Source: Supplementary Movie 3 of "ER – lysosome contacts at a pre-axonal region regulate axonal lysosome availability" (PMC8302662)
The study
The authors change the shape or position of the ER in cultured rat hippocampal neurons and test whether this affects the distribution and movement of late endosomes/lysosomes (called lysosomes here).

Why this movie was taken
It compares live neurons at day 7 in vitro carrying a control plasmid (pSuper; top row) with neurons carrying shRNAs against RTN4 and DP1, two proteins that shape ER tubules (bottom row). LAMP1-GFP (green in merges, dark on a light background when alone) marks lysosomes; neurofascin antibody (NF, magenta) marks the axon initial segment; a fill (dark in merges) shows the cell shape. Left: merge. Middle: LAMP1 alone. Right: a straightened 30 µm stretch of proximal axon, merge above and LAMP1 below, soma side left, axon side right. The orange dashed line is not explained; it probably marks the stretch shown at right. Spinning disk confocal; the paper gives 300 s of imaging for this experiment. No clock is printed. Scale bars 10 µm.

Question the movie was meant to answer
How do the number and movement of LAMP1-positive organelles in the proximal axon compare between control and RTN4 plus DP1 knockdown neurons?

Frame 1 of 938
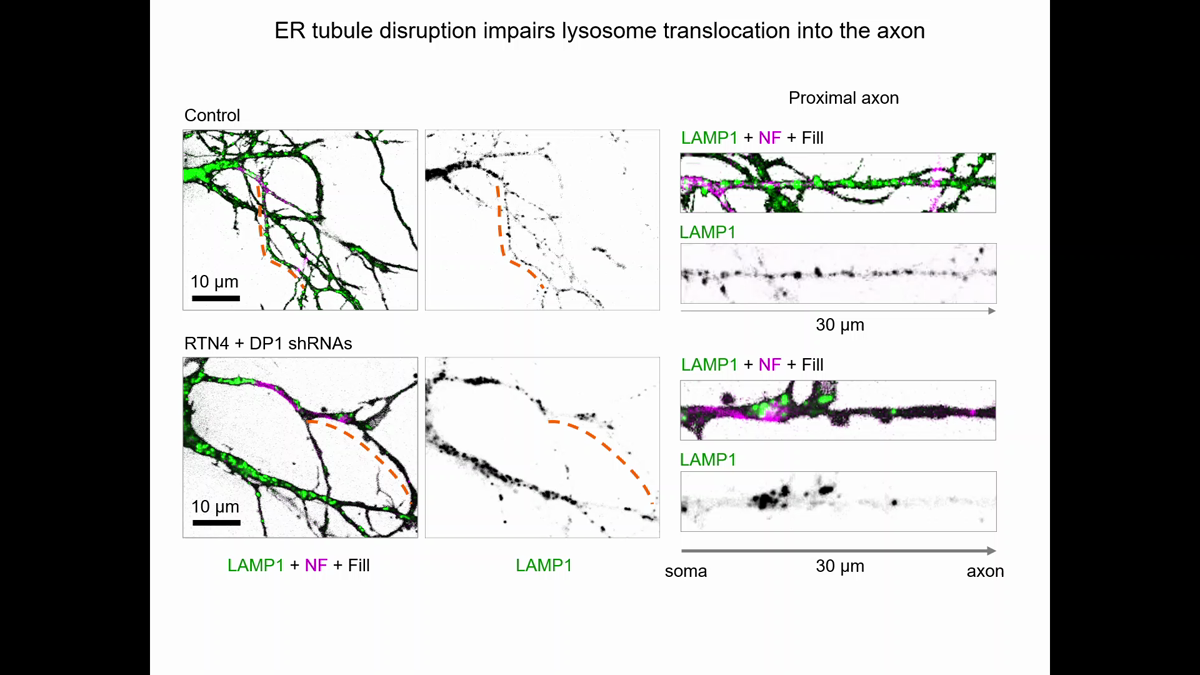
Neurons keep most of their degradative lysosomes in the soma and dendrites and send only a share into the axon. From other work, kinesins carry LAMP1 organelles outward along axonal microtubules and dynein brings them back, with entry controlled near the axon initial segment, which neurofascin marks here. RTN4 and DP1 insert hairpins into the ER membrane and hold it in curved tubules; losing them favours sheets. Tubules that contact lysosomes are thought to help them divide and leave the soma, so the knockdown tests whether axonal supply depends on ER shape.

At the start, the control axon is well stocked: some twenty LAMP1 puncta, mostly small, are strung along the whole 30 µm. The knockdown axon is nearly empty beyond its first half, with one clear punctum and faint diffuse signal further out. Its large LAMP1 bodies, single swollen organelles or tight clusters, gather nearer the soma, beside neurofascin. Other filled processes meet the axon there, so some may belong to a branch or a crossing neurite. Thick neurites in the same field are packed with LAMP1, so weak reporter expression is an unlikely explanation; poor entry probably is the cause, though one still frame cannot show movement.

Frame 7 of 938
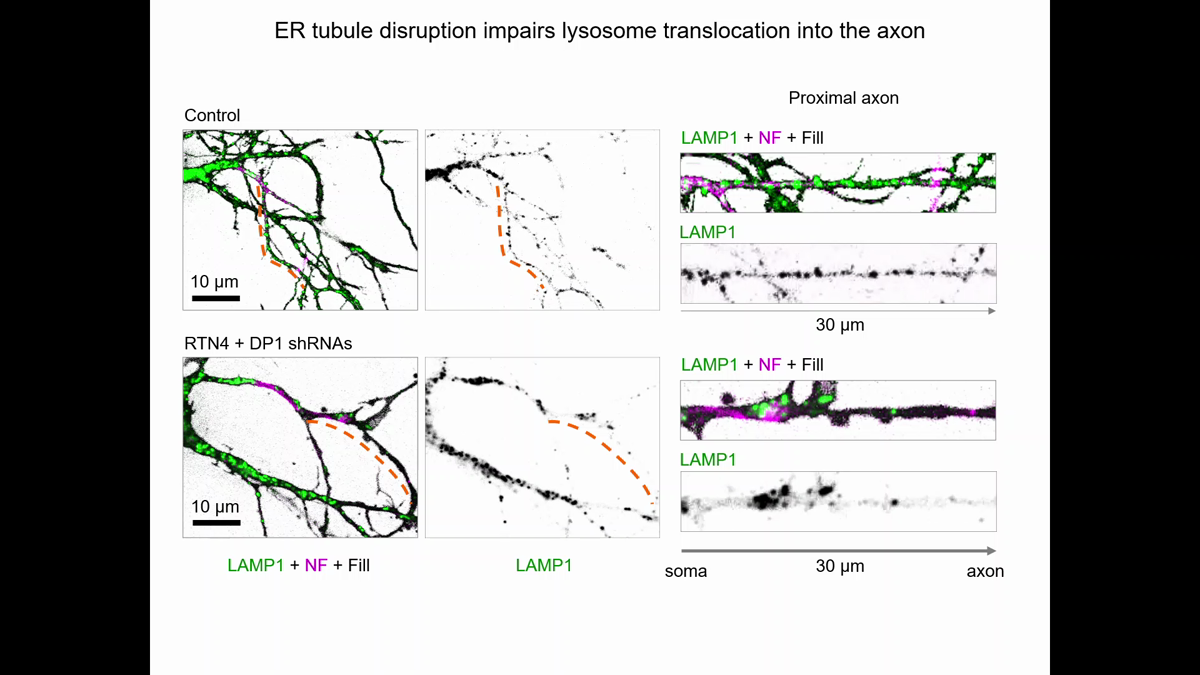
The control axon's lysosomes are already rearranging, while those in the knockdown axon largely hold position. In the control, some LAMP1 organelles stay put, including a large one near mid-stretch. Around it, a nearly continuous row forms on its soma side, and a larger punctum now sits about 5 µm farther along the axon. This mix of parked and moving organelles would fit motors engaging and releasing cargo on microtubules. The puncta are too alike to match across the change, so arrival, merging and travel direction cannot be told apart.

In the knockdown, the large bodies beside neurofascin remain, with only small shifts in their packing, and the lone punctum beyond them has not moved. No clear new LAMP1 organelle enters the outer half, which fits poor supply but is too brief to prove it. The merges do not update with LAMP1, so they serve only as anatomical references.

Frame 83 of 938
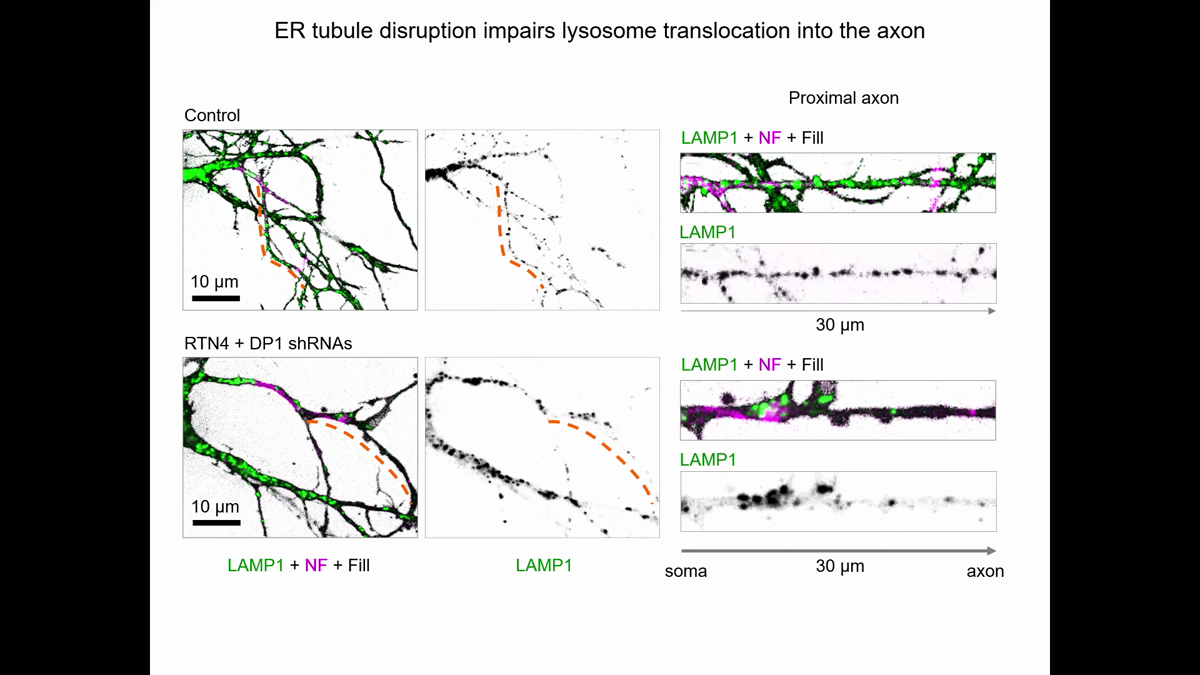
The knockdown axon still receives a lysosome from the soma side, but it stops at the cluster beside neurofascin. Early in the interval one LAMP1 body leaves the soma end, runs about 5 µm outward within some 7 s and joins the cluster's near edge, a sustained run of the kind kinesin drives. The cluster stretches along the process, then resolves into a row of rounded bodies with its edge about 1 µm closer to the soma. This favours several large organelles over one swollen lysosome, though fission of an elongated body would look similar. Farther out, a small punctum creeps about 2 µm outward from the base of the side process and a faint one comes in from the distal end, while the lone punctum stays parked.

In the control, the large mid-stretch organelle also stays put while smaller ones regroup around it: one travels about 3 µm outward in the outer axon, and others move toward the soma. The axon remains stocked, so the contrast so far lies in how many lysosomes occupy the outer axon, not in an arrest of movement.

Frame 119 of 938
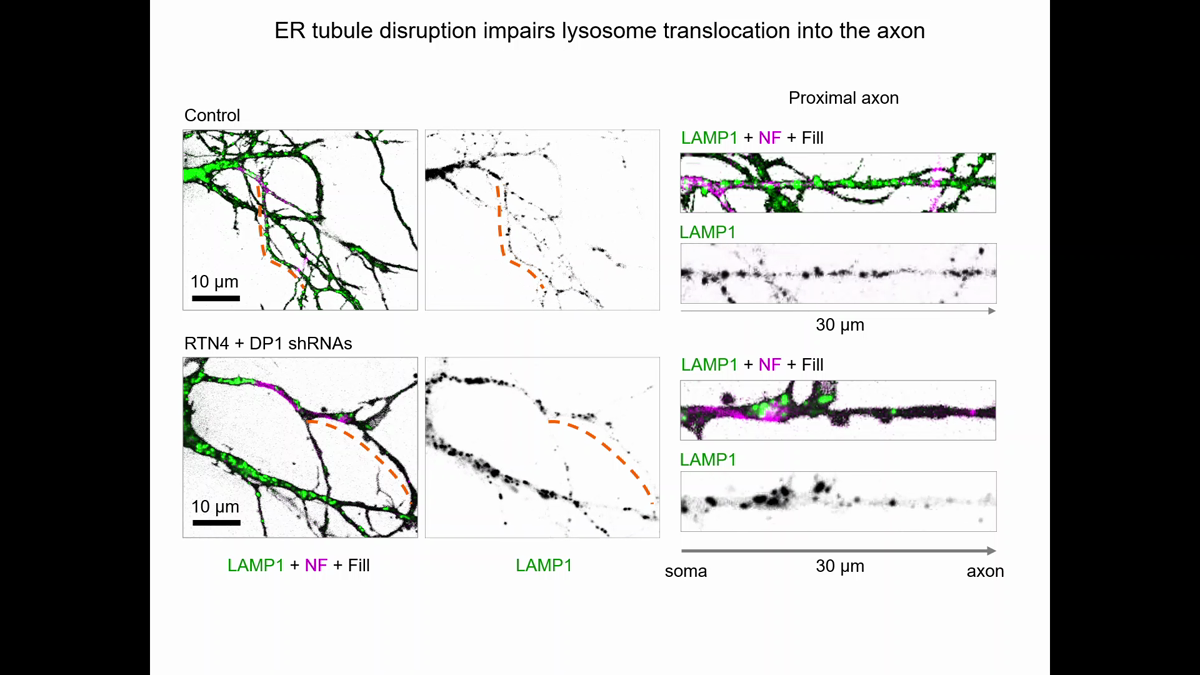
In the knockdown, one large LAMP1 organelle leaves the cluster beside neurofascin and travels about 3 µm toward the soma, covering most of that distance in the second half of the interval. It keeps its rounded shape as the gap behind it widens, which supports the cluster reading over a single swollen lysosome. Axonal microtubules point their plus ends outward, so dynein is the probable motor, and a general motor failure looks unlikely. The outer axon is sparse but not still: two small puncta travel inward from its distal end, one reaching the lone parked punctum, while the small punctum that had crept out from the side process stops about 3 µm short of it. These could be organelles returning from farther out, so the few spots here need not all be fresh supply from the soma.

In the control, puncta continue to redistribute around the stationary mid-stretch organelle, with several clear runs toward the soma. Part of the outer third empties while LAMP1 collects near the distal end, but organelles remain on both sides, so this gap probably reflects uneven traffic rather than failed supply.

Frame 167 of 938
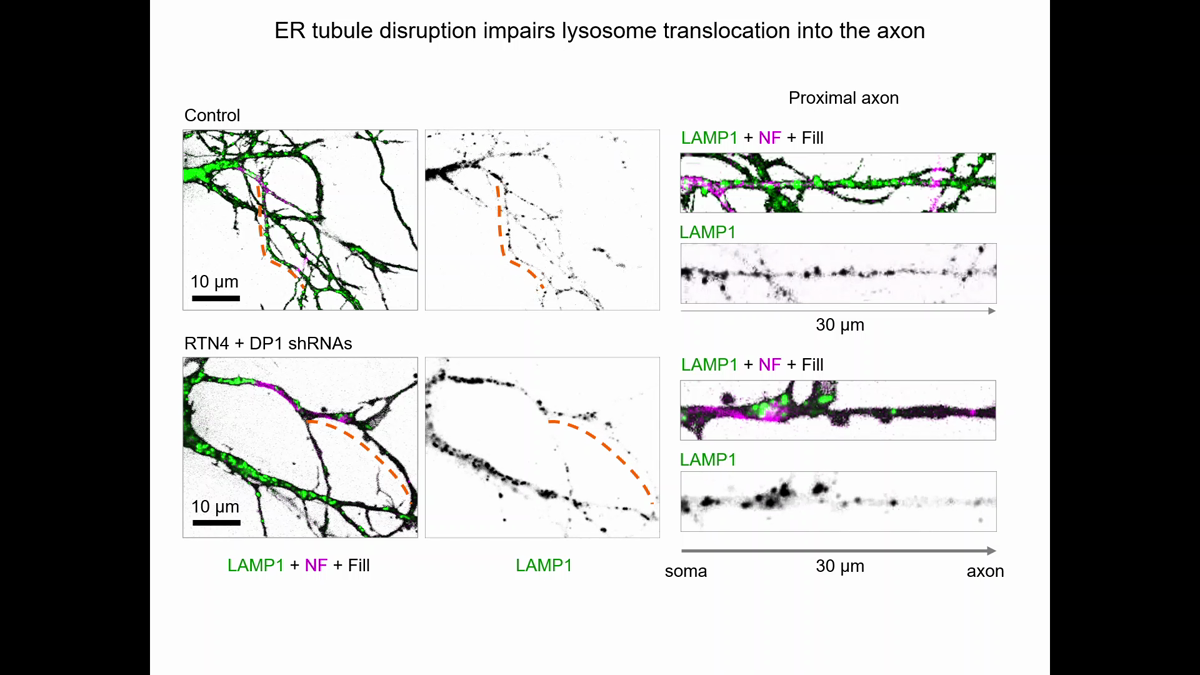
The knockdown lysosome that ran toward the soma has now stopped and stays parked about 3 µm from its cluster. Motor pulling here is therefore brief, probably ending when the motors disengage or the organelle is held by a tether or an opposing motor. The cluster beside neurofascin keeps repacking, drawing closer together and then spreading slightly, but its large members never leave for the outer axon. The lone punctum there still has not moved, nor has the small one parked on its soma side. A second faint punctum completes its run from the distal end to within about 2 µm of the lone one, then is lost.

In the control, small LAMP1 organelles have partly refilled the stretch of outer axon that had emptied, while the group near the distal end has thinned. One organelle can be followed from the distal group about 7 µm toward the soma, so return from farther out supplies at least part of this refilling, with dynein the probable motor. The large mid-stretch organelle stays put, so traffic continues around it.

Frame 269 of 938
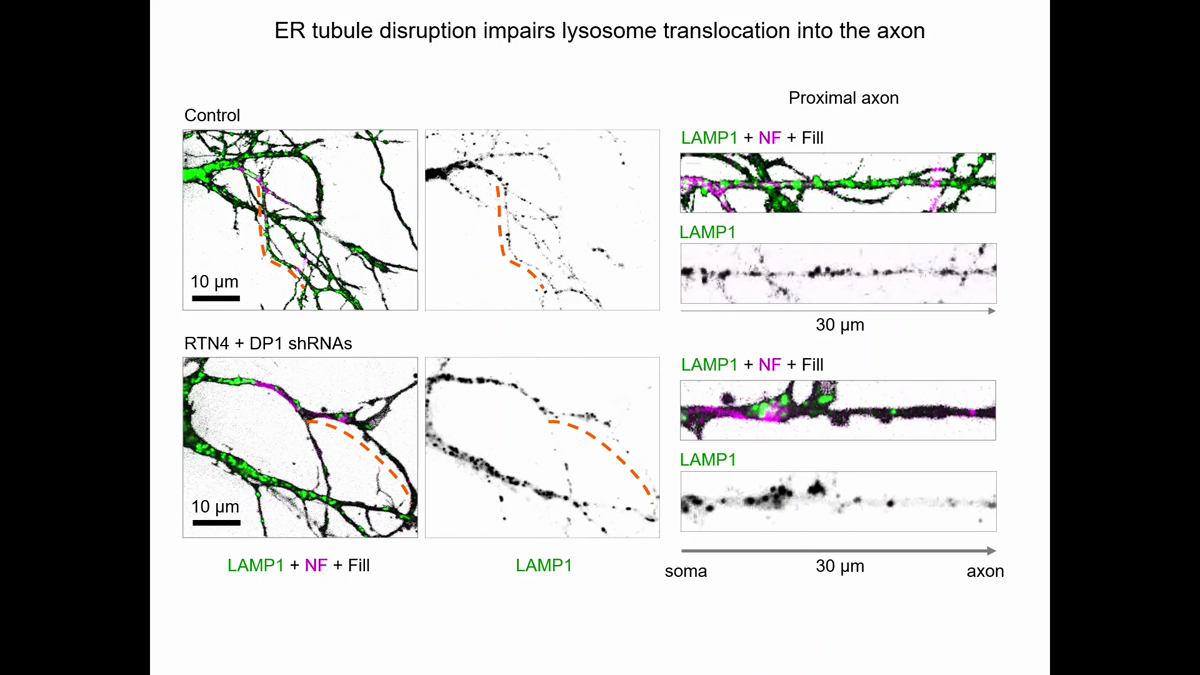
The control axon keeps exchanging lysosomes around fixed stopping points, and the runs that can be followed mostly head for the soma. Several LAMP1 organelles pack closely around the large one at mid-stretch, while the stretch just beyond it thins and a group builds up again near the distal end. One track leads inward from the outer axon to mid-stretch, another continues from there toward the soma, and others leave the distal end the same way. Dynein-driven return is therefore a large part of this traffic, though small, dim outward carriers could be missed.

In the knockdown, a second large body leaves the cluster beside neurofascin and runs about 2 µm toward the soma, stopping close to the earlier runner; one of the pair then moves on to join a tighter group at the soma end. The cluster sends no large member outward, and the lone punctum and the one on its soma side hardly move. Late in the interval a faint punctum enters from the distal end and a darker one appears at that edge, so some of the few outer organelles are arriving from farther down the axon.

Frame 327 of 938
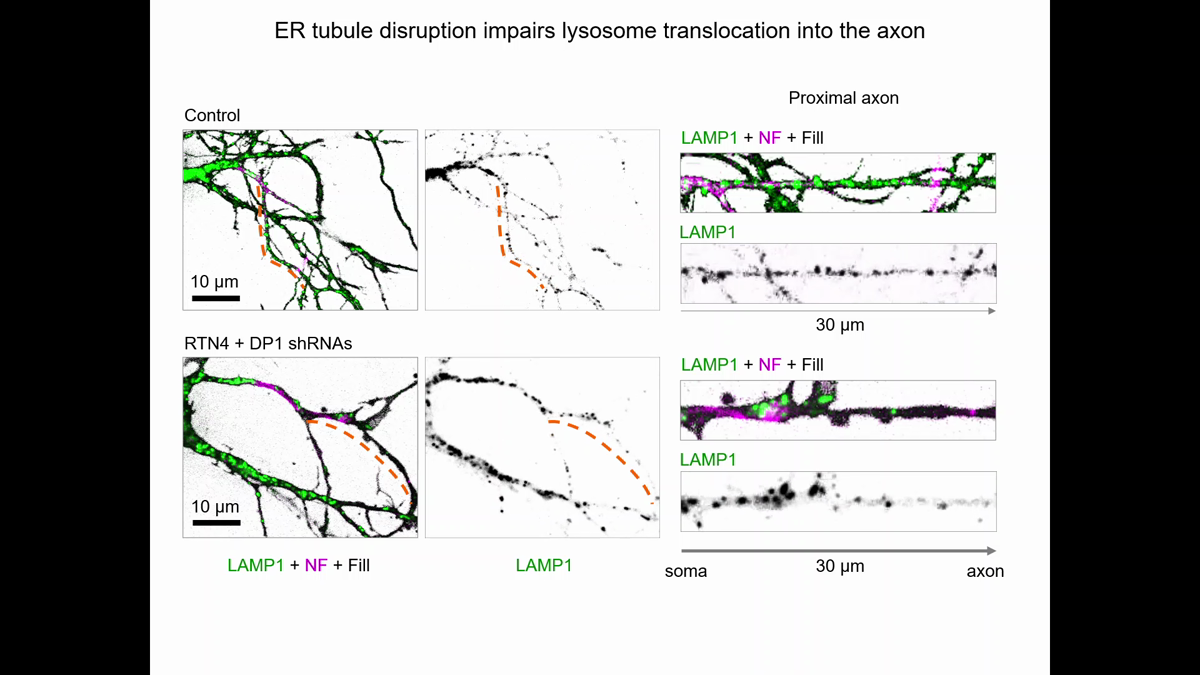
In the knockdown, a lysosome comes into the outer axon from the distal side. A dark LAMP1 organelle waits at the distal end of the stretch, then runs about 5 µm toward the soma late in the interval, and a fainter one has already made a similar journey. Dynein is the probable motor. The outer axon therefore holds sparse traffic that includes organelles returning from farther out. Nearer the soma, the cluster beside neurofascin resolves into separate rounded bodies, and one at its soma-side edge shifts nearly 1 µm into the gap. The neighbouring group also opens, with small LAMP1 bodies appearing toward the side process, and another appears off-axis at the soma end, so some of this motion may belong to branches or crossing neurites. The lone outer punctum barely shifts.

In the control, the tight group around the large mid-stretch organelle opens into spaced puncta, and puncta reappear in the thinly filled stretch beyond. The clearest of these come in from the distal group, moving several micrometres toward the soma, while one beside the pause site creeps about 1 µm outward. Return from the distal axon thus explains much of the refilling.

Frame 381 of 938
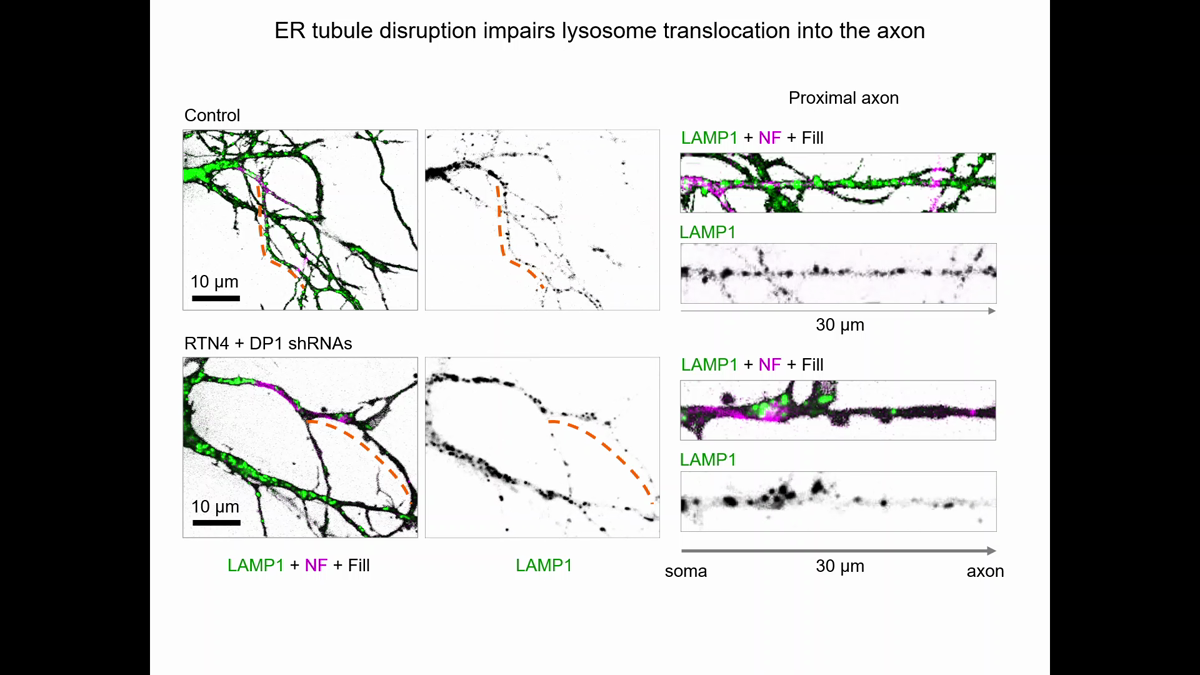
In the knockdown, one lysosome now gets out, the first clear run from the neurofascin-side cluster into the outer axon. A LAMP1 body leaves the cluster's outward edge and covers about 5 µm in a few seconds, while the organelle arriving from the distal end runs in past the lone parked punctum. The two meet about 3 µm on the soma side of that punctum. A dark body then continues outward, passes the parked punctum, which briefly looks enlarged, and hovers 5 to 6 µm beyond it, while a fainter spot moves back toward the cluster. Passing is the simplest reading, with kinesin carrying one out and dynein the other in, but at the meeting point either could have turned around. The axonal track clearly still carries lysosomes, which makes scarce entry or loading a likelier defect than blocked transport. The large bodies beside neurofascin stay behind, while two nearer the soma draw together into one dense spot, either docked or fused.

In the control, puncta keep regrouping around the mid-stretch pause site and still fill the outer axon, so passage there needs no single rare event.

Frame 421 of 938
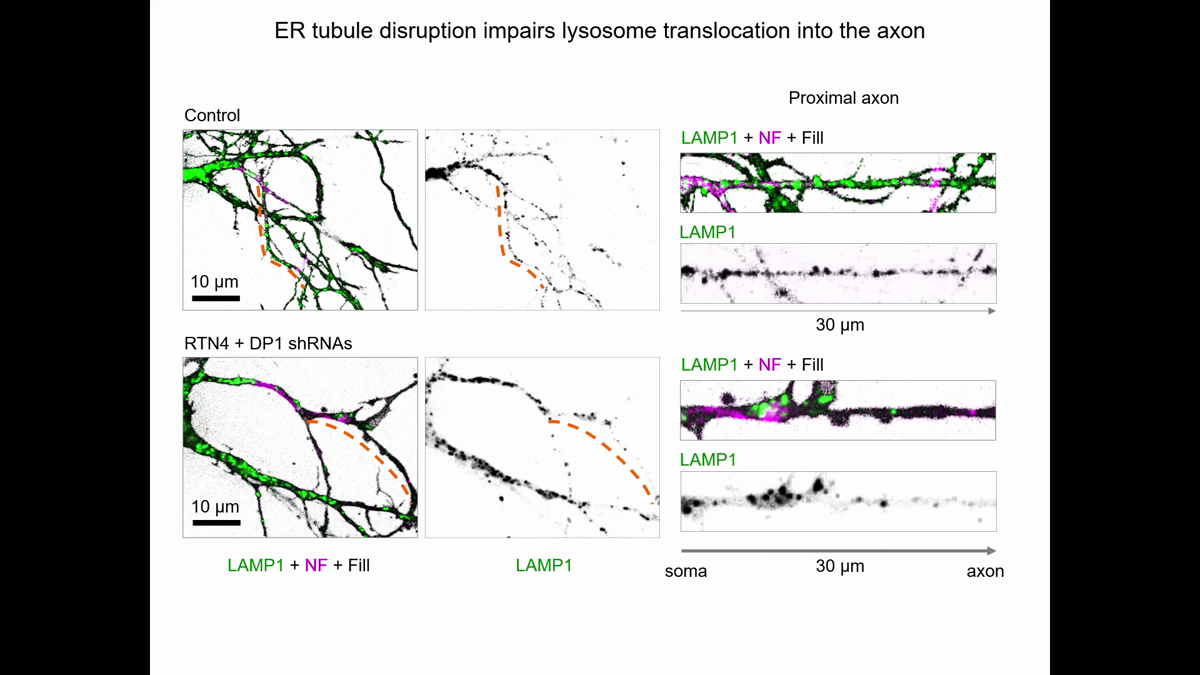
In the knockdown, the outward runner proves to be a real export: after hovering, it resumes, covers about 4 µm in some 3 s and leaves the distal end of the stretch early in the interval. Its stop was therefore a pause, as expected if kinesin re-engages on an intact track. No second dark body follows, and the outer axon returns to the lone parked punctum and faint spots, so each exit is probably limited by how rarely lysosomes enter.

Nearer the soma, the dense spot separates into several bodies, which favours docking over fusion. The largest part runs 3 to 4 µm toward the soma and gathers with others at the soma end, while a smaller one moves outward and joins the soma-side edge of the neurofascin-side cluster. Motion there is bidirectional, yet this delivery stops at the cluster.

In the control, small LAMP1 organelles keep regrouping around the persistent mid-stretch ones and in the outer axon, so that region stays stocked.

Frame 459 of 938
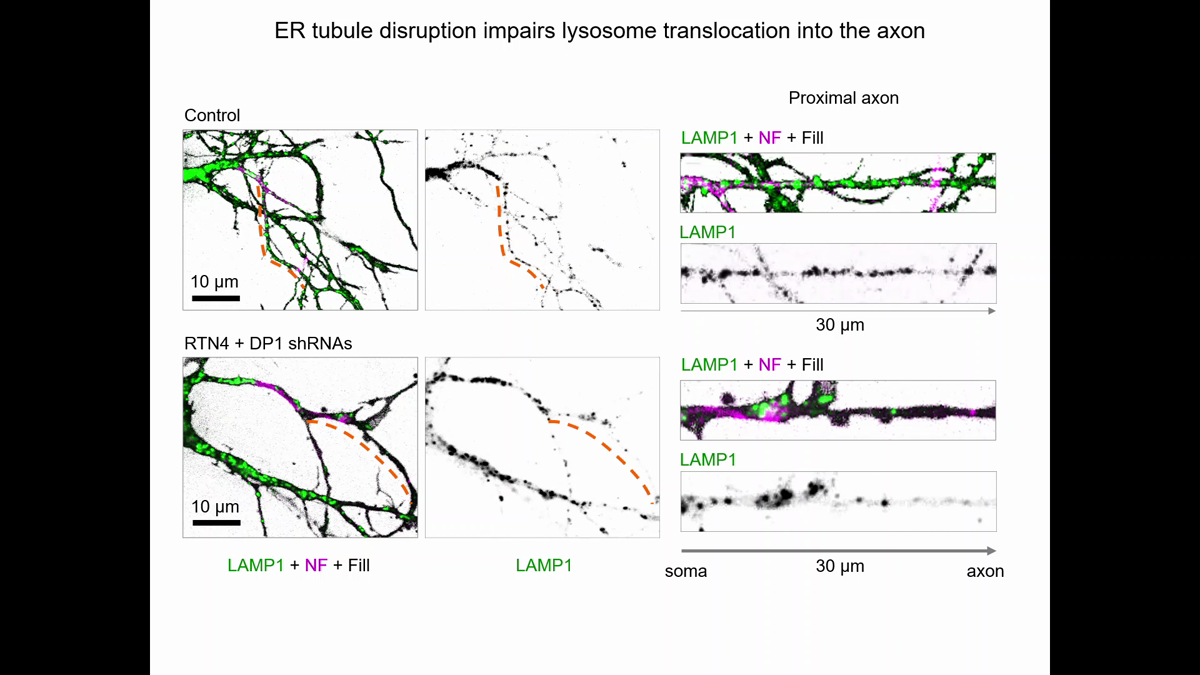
Knockdown lysosomes leave the neurofascin-side cluster here, but toward the soma. Two LAMP1 bodies break from its soma-side edge one after the other: the first runs 3 to 4 µm inward, and the second stops about 2 µm out and hovers there. On axonal microtubules this points to dynein. Meanwhile one large body from the soma-end group moves quickly into the side process that the fill shows joining there, lingers, then leaves the straightened stretch. Whether the process is a branch or a crossing neurite is unclear, so its microtubule polarity, and hence that motor, cannot be inferred.

Farther out, a small dim punctum that had been stationary about 5 µm beyond the lone one runs outward and leaves the stretch, a second, weaker exit. The lone punctum and the spot on its soma side stay parked.

In the control, LAMP1 thins just beyond the soma-side group while the middle of the stretch fills into a nearly continuous row. Organelles can be followed moving in from the outer axon toward this row, so inward return supplies at least part of it.

